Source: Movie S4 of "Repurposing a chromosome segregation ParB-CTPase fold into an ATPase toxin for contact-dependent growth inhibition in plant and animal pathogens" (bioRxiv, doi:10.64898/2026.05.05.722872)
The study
ToxB is the C-terminal domain of a CdiA protein from a bacterial contact-dependent inhibition system (here from Erwinia amylovora). It has a fold related to the nucleotide-binding part of ParB, a chromosome segregation protein. The authors produce ToxB and single-alanine variants inside Escherichia coli from an arabinose-inducible promoter and image the cells.

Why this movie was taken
It follows one variant with a substitution in the conserved GxxR phosphate-binding motif. The movie title and main text call it N106A; the matching figure legend says H107A, so the exact residue is unsure. Cells are E. coli MG1655 with phase contrast in grey and HupA-GFP in green, a chromosomally encoded fusion of a DNA-binding protein that marks the nucleoid. Single merged panel; the legend describes microfluidics imaging. The printed clock runs from 00:00 to 06:35 hours, about 5 min per frame; whether zero is the moment of induction is not stated. The scale bar is unlabelled (the related figure states 2 µm, which may not apply here).

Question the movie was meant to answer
What happens to cell growth, cell shape and the nucleoid signal over time in cells producing this ToxB variant?

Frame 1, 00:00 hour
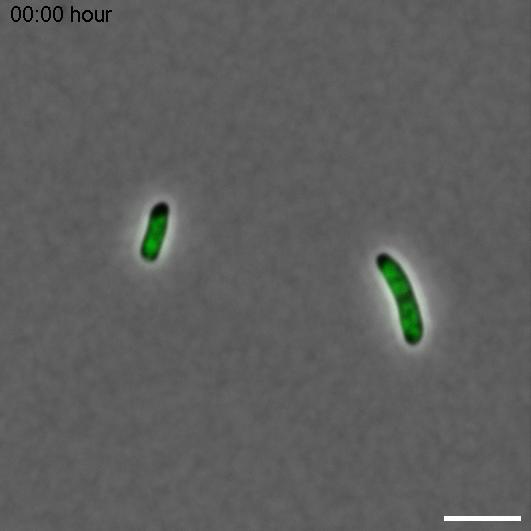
Two isolated E. coli cells appear to be at different points of an ordinary cell cycle. HupA-GFP, a fusion of the HU alpha subunit that binds DNA with little sequence preference, reports where each chromosome lies. In the shorter cell it forms one continuous mass that leaves one pole free of DNA, as expected of a cell with a single nucleoid. The longer, gently curved cell has HupA-GFP in both halves with a dimmer gap near the middle, so it has probably copied its chromosome and is separating the two, although no clear constriction is visible yet.

In healthy E. coli, growth, replication, segregation and division are coupled: the rod elongates, the sister nucleoids move apart, and FtsZ builds the septum in the DNA-poor space between them. A toxin could break this chain at several points, by stopping growth, blocking division so that cells become filaments, or disturbing the nucleoid. The ParB-like fold of ToxB suggests nucleotide binding, and the GxxR substitution probably weakens phosphate contacts. The experiment therefore asks whether cells making this variant are still poisoned. Both rods look intact, with compact, DNA-associated signal and no filamentation, but since the induction time is unknown, this may not be a toxin-free baseline.

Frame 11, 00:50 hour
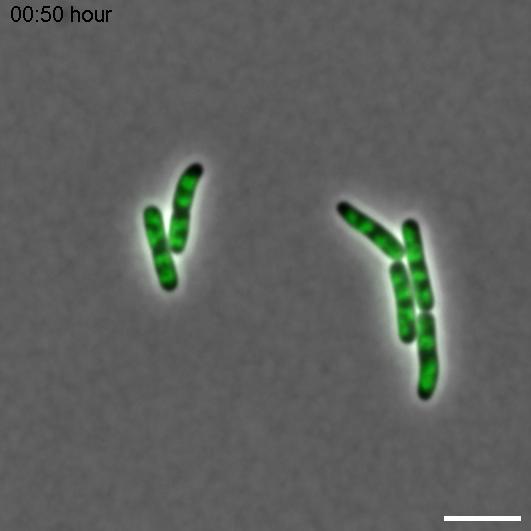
The cells are growing and dividing quickly, so this variant has not visibly blocked the cycle so far. The longer cell constricts by about 00:15 at the DNA-poor gap between its nucleoids, confirming that it was near division, and both daughters constrict again by 00:35, giving four cells. The shorter cell divides once. Combined cell length rises about threefold or more in 50 min, a doubling time near half an hour. Newborn cells then slide alongside their sisters, probably because elongation pushes them past each other once the septum has split.

HupA-GFP now forms several lobes per cell, with gaps where nucleoids separate. In fast-growing E. coli, overlapping replication rounds produce such multi-lobed nucleoids, so this probably reflects ongoing replication and segregation. One daughter in each family keeps a DNA-free pole through division, so the earlier single-nucleoid explanation is incomplete; it may be an inherited old-pole feature. Weak toxicity, low expression or a delayed effect remain possible.

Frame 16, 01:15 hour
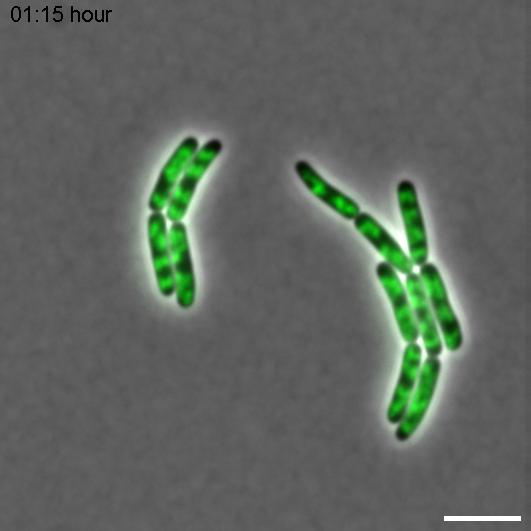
The cells complete another full generation at normal size, so this variant is still not slowing growth or blocking division. All six cells constrict between about 00:55 and 01:05, giving four cells in one family and eight in the other. Combined length nearly doubles in 25 min, slightly faster than my earlier estimate, and cells at similar stages remain about as long as before. Mass growth and septation are therefore balanced. The near-synchrony within each family is expected from shared ancestry.

HupA-GFP remains lobed along the rods, and every daughter receives signal, so segregation probably keeps pace with division; HU cannot show whether each chromosome is complete. The paler cell wedged between sisters probably reflects phase halo rather than DNA loss. DNA-poor caps persist at the outer ends of both families, supporting an inherited old-pole feature.

As septa split, the files bend at the new junctions, and one daughter swings outward by 01:05, probably because elongating neighbours push on it. Low expression or delayed toxicity remains possible.

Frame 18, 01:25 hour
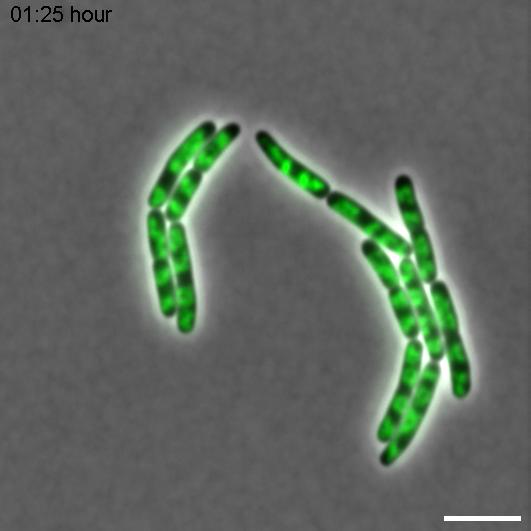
The cells begin another division round only about 20 to 25 min after the last, so elongation and septation remain coupled despite this variant. Between 01:20 and 01:25, clear mid-cell constrictions appear in two cells of the smaller family and three of the larger. HupA-GFP lies on both sides of each constriction, so each future daughter receives DNA. Their sisters are still elongating, several with a DNA-poor central gap; this spread in timing is ordinary cell-to-cell variation so far.

Most unconstricted cells lengthen by roughly 30% in 10 min, matching the earlier doubling time. The outermost cell of the larger family may differ: it gains only about 15%, looks slender, and its HupA-GFP gathers into brighter spots while its outer pole stays DNA-poor. That could be local nucleoid compaction or an early, weak toxin effect, but one cell over two frames cannot separate these from natural variation. Elongation of the file behind it probably helps push this cell toward the other family.

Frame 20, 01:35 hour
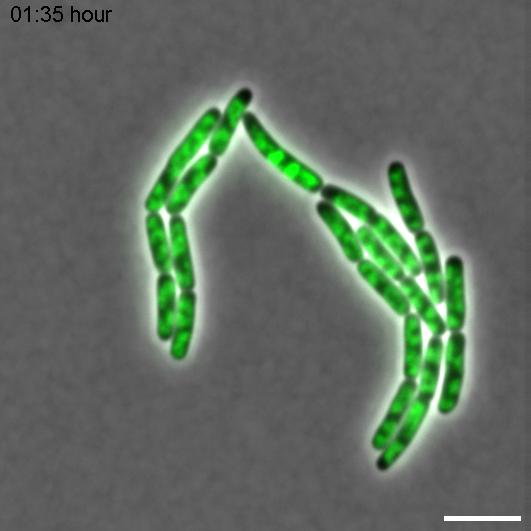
Most cells finish the division round, so this variant is still not causing a population-wide block. Eight of twelve cells split by 01:35, giving 20, and HupA-GFP enters every daughter. In the larger family, two others show mid-cell narrowing and are probably about to follow; the longest cell of the smaller family also remains undivided.

The outermost cell of the larger family is now a clearer exception. It lengthens only about 15 to 20% in 10 min, against nearly 30% for its neighbour, and shows no constriction. Its HupA-GFP grows brighter in three lumps toward the inner end, while its inner half looks wider, weakening my "slender" description. The persistence makes a brief fluctuation less likely. The nucleoid may be compacting locally, or continued HU synthesis may outpace dilution in a slow-growing cell. Uneven ToxB production could explain why one cell differs, but spontaneous damage could too.

Elongation brings the families into contact by 01:30, and the cells begin sliding past each other.

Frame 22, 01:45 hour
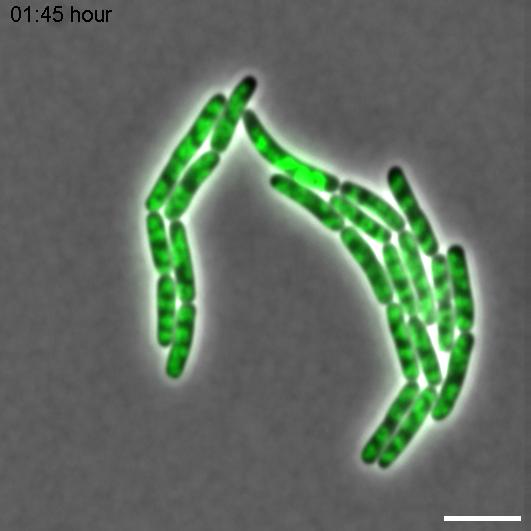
Biosynthesis is slowing and growth is becoming uneven, although division still completes in most cells. The two lagging cells of the larger family split by 01:40, giving 22 cells. Many in that family still lengthen by about 30% in 10 min, but two at its outer flank gain only about 15%. The smaller family also slows to roughly 10 to 15%, and its longest cell remains undivided without a clear constriction. The colony's total HupA-GFP, which doubled in a little over 20 min until 01:35, levels off between 01:40 and 01:45. Growth and marker accumulation faltering together suggest that protein synthesis is falling behind. This could be an early toxin effect, but one interval is not enough to show it.

In the outlier, the nucleoid is probably collapsing. Its HupA-GFP lumps stay separate at 01:40, then largely merge into a brighter mass by 01:45, leaving the inner pole DNA-poor. The merging supports compaction, though saturated signal may exaggerate it and continued HU synthesis may add brightness. This cell lengthens about 15%, stays wider where the mass lies and does not constrict. Normally, lobes would separate before division; here they come together, suggesting failed segregation, whether from ToxB or spontaneous damage.

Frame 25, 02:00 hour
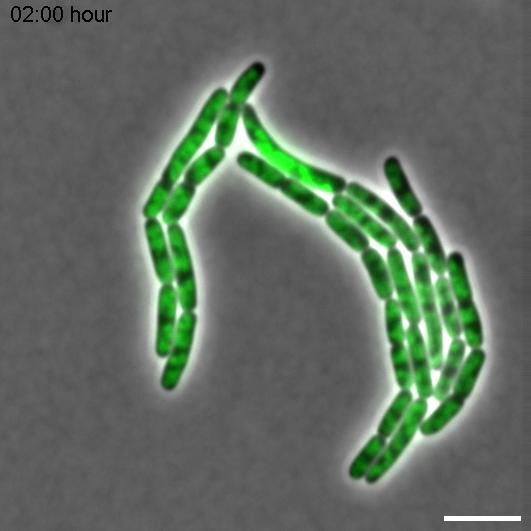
Elongation is now slowing across both families while division continues. Most cells measured lengthen only about 5 to 25% in 15 min, where the early doubling time predicts about 40%; one at the outer flank gains about 30%. The smaller family's lower four cells are among the slowest and do not divide. Even so, about seven cells elsewhere split or deeply constrict, with HupA-GFP on both sides, and several others narrow. Some daughters look short, probably because division cycles already under way finish despite slower mass growth. Slowing in both families favours a shared cause: delayed ToxB action or a change in medium.

The smaller family's longest cell, late for its division, now constricts well off-centre, about a quarter of the way from its lower end and at a DNA-poor gap. The division machinery is therefore working in this cell but is not placed at mid-cell.

HupA-GFP is dimmer and its lobes are blurrier in many cells. Its colony total also falls by about a tenth, so loss, including bleaching, now exceeds synthesis; looser nucleoids or focus may add to the blur.

The outlier gains roughly 10% without constricting, no less than several neighbours. Its bright mass spreads into a long band and dims, so my "collapsing" reading now looks wrong: the lobes fused but did not stay compact. Unresolved, disorganised DNA or excess HU fits better.

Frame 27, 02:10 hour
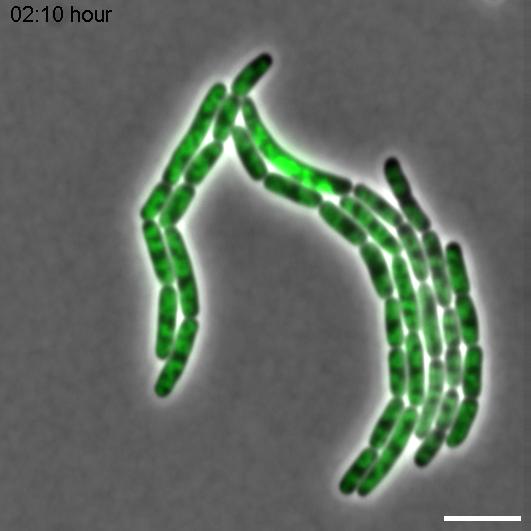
Growth now differs sharply between neighbouring sublineages, while division still runs where elongation continues. The smaller family has almost stopped: most of its cells gain only a few percent in 10 min. Its long cell nevertheless completes the off-centre division, leaving one long daughter and one short one, each with HupA-GFP, so the family reaches ten cells. Septation already begun can finish with little new growth. In the larger family, slender, dim-HupA cells toward the outer flank still lengthen by about 20 to 30%, near the early rate. Four of these split with HupA-GFP in both daughters, and another narrows at mid-cell. Most cells of the inner files gain 0 to 15%. Cells sharing one medium differ this much, so my medium-change explanation looks weaker; uneven ToxB dose or inherited damage is probably more important.

The fast cells may be dim partly because growth dilutes HU, but nearly static cells dim too, suggesting bleaching or reduced HU synthesis.

The outlier gains about 9% without constricting, more than most clearly outlined cells at the colony edge. Its bright DNA signal now fills a shorter central stretch plus one separate inner spot, so segregation remains unresolved.

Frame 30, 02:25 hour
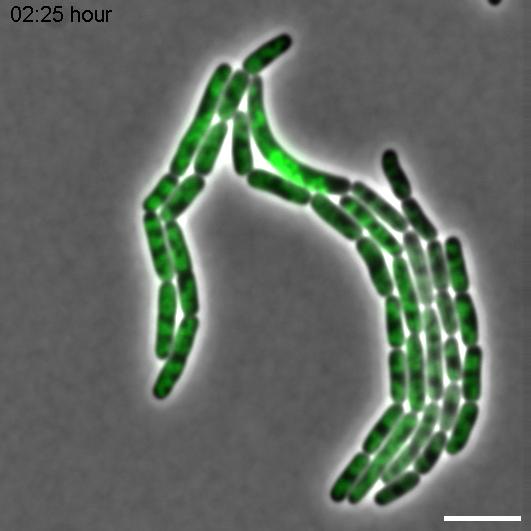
Slow growth now sets the pace of division in most of the colony. Most cells gain about 5 to 15% in 15 min, where the early rate predicts about 40%, and nearly all of them stay undivided. In other work, E. coli adds a roughly fixed length before dividing, so slow elongation alone could delay septation without a specific division block. The smaller family gains about as much without dividing, so "almost stopped" was too strong: it is slowed, not arrested.

The dim-HupA files near the outer flank remain the fastest, but at roughly 15 to 35% most are also slowing. Two cells there finish dividing with HupA-GFP in both daughters, and one end cell swings inward after separating from its sister. Uneven toxin dose still fits this pattern, but ToxB is not measured.

The outlier gains about 12%, more than the 3 to 8% of clearly outlined cells nearby; it bends further and does not constrict. It has therefore changed from an early laggard to one of the faster cells, so its missing septum cannot be put down to slow growth. Its bright mass and inner spot join, then partly separate, so the DNA shifts but does not resolve into sister nucleoids.

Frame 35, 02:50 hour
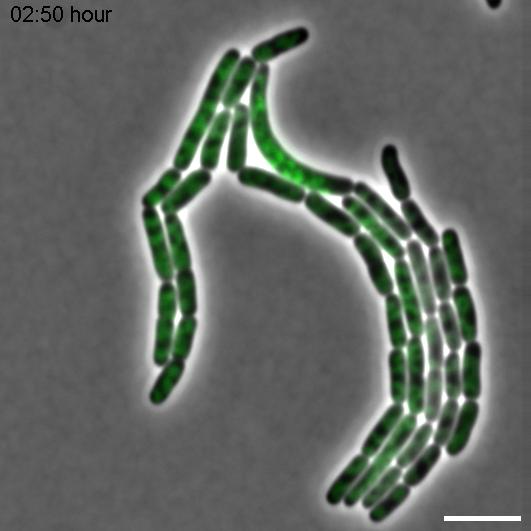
Cell growth slows further across the colony, but the division machinery still works. Most cells lengthen only about 5 to 20% in 25 min, and clearly outlined ones under 10%, where the early rate predicts nearly 80%. The dim-HupA files that had kept growing fastest now slow too, so a shared cause, such as rising ToxB action or a less favourable environment, regains weight alongside uneven dose.

Two of the smaller family's lower cells, undivided for more than an hour, now separate with HupA-GFP in both daughters, and two dim cells in the larger family also split. This supports slow growth delaying septation in these cells rather than a specific block. The long daughter of the smaller family's off-centre division shows no further septum.

The outlier gains about 10% and does not constrict. Its bright mass dims and breaks into speckles, leaving the inner pole DNA-poor; its DNA or HU is probably redistributing without forming sister nucleoids. Total HupA-GFP in the colony falls by about 40%, far more than such slow growth can dilute, so bleaching or HU loss probably contributes.

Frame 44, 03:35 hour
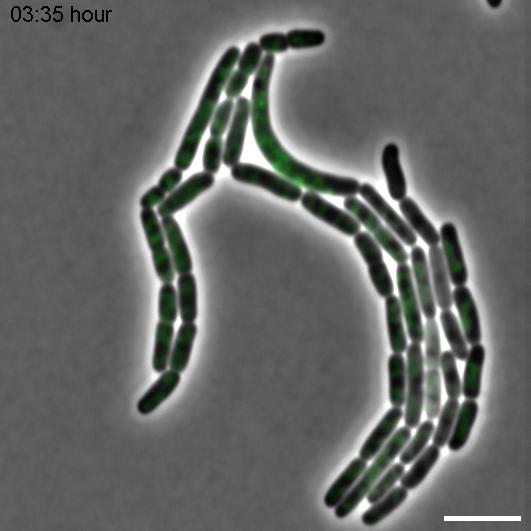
Growth has almost stopped, yet some cells still finish dividing, so mass growth and septation have come apart. Most measurable cells lengthen by 0 to 10% in 45 min, roughly a tenth of the early rate or less. Between about 03:05 and 03:30, four cells near the smaller family's long cell constrict or split into unusually short daughters, each with HupA-GFP. One of the four is the short daughter of the earlier off-centre division, whose own daughters are only about twice as long as wide. An inner-file cell of the larger family also narrows. Some were shorter than undivided neighbours, so my fixed-added-length explanation is incomplete. Reductive divisions, which go on after replication initiation stops, occur as E. coli cultures run out of nutrients [PMC12706056], but a toxin limiting biosynthesis could do the same.

HupA-GFP dims throughout the colony without matching growth, so dilution cannot explain it; bleaching or HU loss probably does. The outlier gains nearly 10% without a septum, and its speckles fade into a dimmer central band. The smaller family's long cell does not divide again. Two cells in the packed middle file turn paler and mottled, perhaps losing cytoplasm, although halos from tight neighbours can do the same. Elsewhere the cells stay dark, so this looks like growth arrest, although viability is unknown.

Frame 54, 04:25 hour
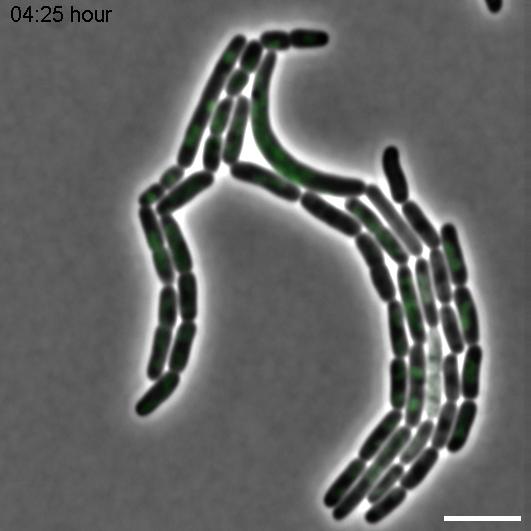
The cells are now close to full growth arrest, and septation has stalled as well. Most cells change length by no more than a few percent in 50 min; the two longest, the outlier and the smaller family's long cell, still gain roughly 5 to 10% without a septum. No cell clearly separates, and an inner-file cell of the larger family stays notched at mid-cell throughout. Its division machinery had begun constricting but has probably lost the wall synthesis or energy needed to finish, so the late reductive divisions appear to have ended. Toxin action or nutrient exhaustion could each cause this.

HupA-GFP fades further, leaving patches or spots in many cells and a smoother, weaker band in the outlier, whose inner pole remains DNA-poor. Without growth to dilute it, bleaching or HU loss is most likely.

A few cells now lose density. In the packed middle file, two cells stay very pale and mottled; halos from neighbours could contribute there. They explain less in the smaller family, where one very short daughter of the late divisions pales from about 04:10 while facing open space on one side. Loss of cytoplasm has therefore probably begun in both families, although no cell bursts.

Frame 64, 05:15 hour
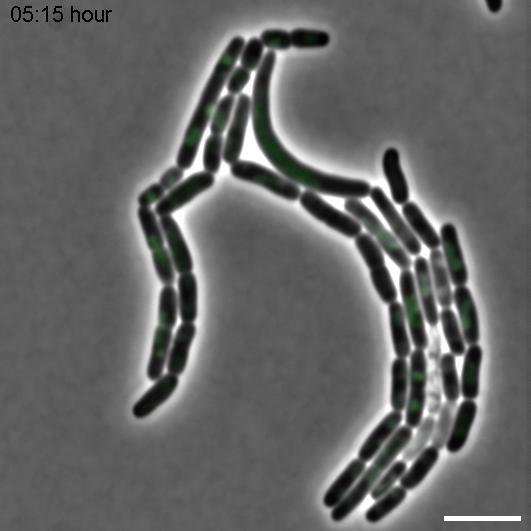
The cells have settled into growth arrest, and a few in the packed middle files may now be losing cytoplasm. Almost no cell changes length by more than a few percent in 50 min, none separates, and the notched inner-file cell stays notched, so septation remains stalled. The outlier and the smaller family's long cell add little or nothing.

The very pale stretch loses its weak HupA-GFP haze and clear outline by 04:35 and does not recover. Two cells just beyond it then turn pale between about 04:40 and 05:00. Phase darkness reflects dry mass, so persistent loss with fading HupA-GFP fits leakage or lysis better than a mainly optical cause. The short pale daughter in the smaller family stays pale too, and it is not packed between files. Yet another wedged cell darkens, and halos from tight neighbours can hide contrast, so death is not proven.

Most other cells stay dark and intact with weak HupA-GFP, some keeping discrete spots; the outlier's band fades slightly. Arrest therefore appears widespread, with possible lysis confined to a few cells.

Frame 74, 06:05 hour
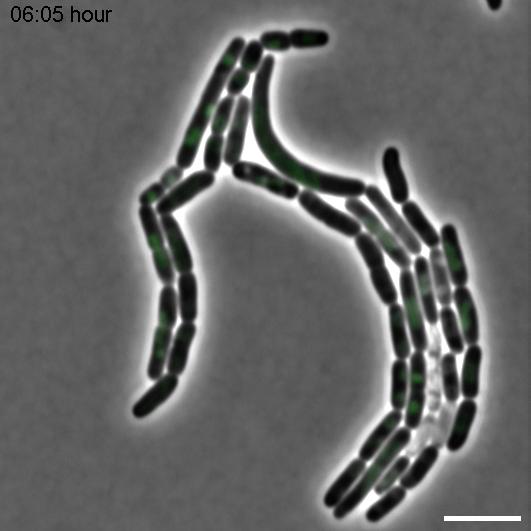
The arrest holds, while structural damage spreads to a few more cells. No cell separates, most lengths stay the same, the inner-file cell remains notched, and the outlier, if anything, shortens by a few percent, so growth and septation show no sign of recovery.

The two cells that turned pale in the packed middle files now lose most of their remaining outline, especially from about 05:50. This progression strengthens leakage or lysis over a purely optical effect, although neighbouring halos still obscure the boundary.

The inner-file cell lying against the outlier stays evenly dark until about 05:50, then from 05:55 develops several persistent pale spots while its envelope stays intact. Its cytoplasm has probably pulled apart locally, through membrane retraction or loss of turgor; bright inclusions are an alternative. Because this cell borders open space, crowding alone does not explain the damage.

HupA-GFP stays weak and patchy, and the outlier's band flickers without forming sister nucleoids. Whether ToxB or starvation drives the decline remains unresolved.

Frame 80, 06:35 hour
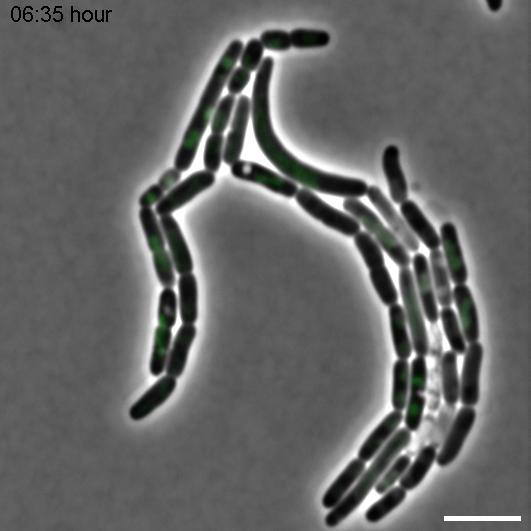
Envelope failure is probably spreading through the still-arrested colony. The two lower cells on the outer flank of the larger family hold their length until 06:20, then lengthen by about 18% in 10 to 15 min and turn evenly grey as their weak HupA-GFP disappears. An inner-file cell pales along half its length by 06:15, another turns greyer, and the dark cell at the free end of an outer file greys at its inner end from 06:25. A faint round body and a small particle appear beside this part of the colony from about 06:20; they may be released material or passing debris. Balanced regrowth should preserve cytoplasmic density, so water entry, wall stretching and leakage fit better, although growth at low density is not excluded. The flank cells border open space, so crowding halos cannot easily explain them.

In the inner-file cell against the outlier, the scattered pale spots give way to one bright, round spot near a pole by 06:25. This favours a vacuole-like void or an inclusion over my earlier idea of several local retractions. A smaller-family cell gains a pale spot too, while HupA-GFP next to it brightens, perhaps because its cytoplasm condenses.

No cell divides, and the outlier is essentially unchanged. The variant therefore did not prevent early growth, but whether ToxB or starvation caused the late decline remains unresolved without a control.

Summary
E. coli couples elongation, chromosome segregation and septation, and HupA-GFP shows the nucleoids. Until about 01:35 this coupling held: two cells became 20, with mass doubling roughly every 25 to 30 min, lobed nucleoids shared between daughters and HupA-GFP accumulating faster than growth diluted it. One outer cell departed from about 01:25: it elongated without dividing while its HupA-GFP lobes merged into a bright mass. Total HupA-GFP stopped rising at 01:40 to 01:45, as growth began to slow, which suggests a general loss of biosynthesis. Growth slowed unevenly, first in the smaller family and last in the outer files of the larger one. A few cells still divided until about 03:30, some into very short daughters. By 04:25 growth and septation had nearly stopped, and HupA-GFP had faded more than dilution can explain. Paling began in two packed cells after about 03:05 and in one very short daughter from about 04:10, spread from 04:35, and by 06:35 two flank cells had lengthened and turned grey, probably from envelope failure. Delayed ToxB action fits this sequence; starvation is not excluded, though steady medium flow would weaken it.

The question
Partly answered. Cells making this variant grow and divide normally for about three generations (00:00 to 01:35), slow from 01:45 and are nearly arrested by 04:25. Most stay normal-sized rods; two cells end clearly long and a few end very short. The nucleoid signal starts lobed and segregating, brightens until 01:40, forms one abnormal mass in the outlier (01:45 to 02:25), then dims to weak patches (04:25, 06:35). Bleaching may contribute.

The paper's wild-type ToxB movie with the same type of marker shows a harsher course in one cell: it constricts but its daughters do not separate, the nucleoid signal fuses and brightens until 01:40 on that clock, and the cell pales and loses all signal by 03:40. The variant colony divides freely first and fails later, so the comparison suggests delayed or weaker, but not abolished, toxicity, in line with the authors' listing of this movie as showing a variant that remains toxic. One wild-type cell and clocks that may not match limit this. Induction time, ToxB level and an empty-vector control are missing from the movies.

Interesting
1. The smaller family's long cell splits off-centre, at about 28% of its length, between 01:50 and 02:10; the short daughter later divides again, and one of its daughters pales early. A quarter-position septum would fit a cell that missed its mid-cell division, since unused division sites in E. coli filaments can stay active [PMC5061873]. Off-centre division also occurs as growth slows, linked to glycogen at the old pole displacing the nucleoid [PMC12706056]. Sure of the split, unsure of the cause; image FtsZ, MinD and glycogen.

2. The outlier lengthens by about 80% after 01:35 without dividing while its HupA-GFP merges. It begins as a laggard but from 02:00 to 02:50 outgrows its clearly outlined neighbours, so slow growth does not explain the missing septum. Its fused nucleoid resembles the wild-type ToxB cell, so it may carry more active toxin; DNA damage or excess HU are alternatives. Sure of the pattern, but it is a single cell. Test with a DNA dye, origin and terminus markers, an SOS reporter and tagged ToxB.

3. Late damage is selective: paling starts in the packed middle file and a very short daughter, then reaches flank cells that lengthen as they lose density. In the paper's wild-type movies, cells also turn grey one by one while keeping their outlines, and a cytoplasmic marker disappears cell by cell. This could reflect toxin dose, lineage or wall weakening. Moderately sure of leakage; add propidium iodide and a membrane dye, map damage onto lineages, and compare uninduced cells under verified flow.

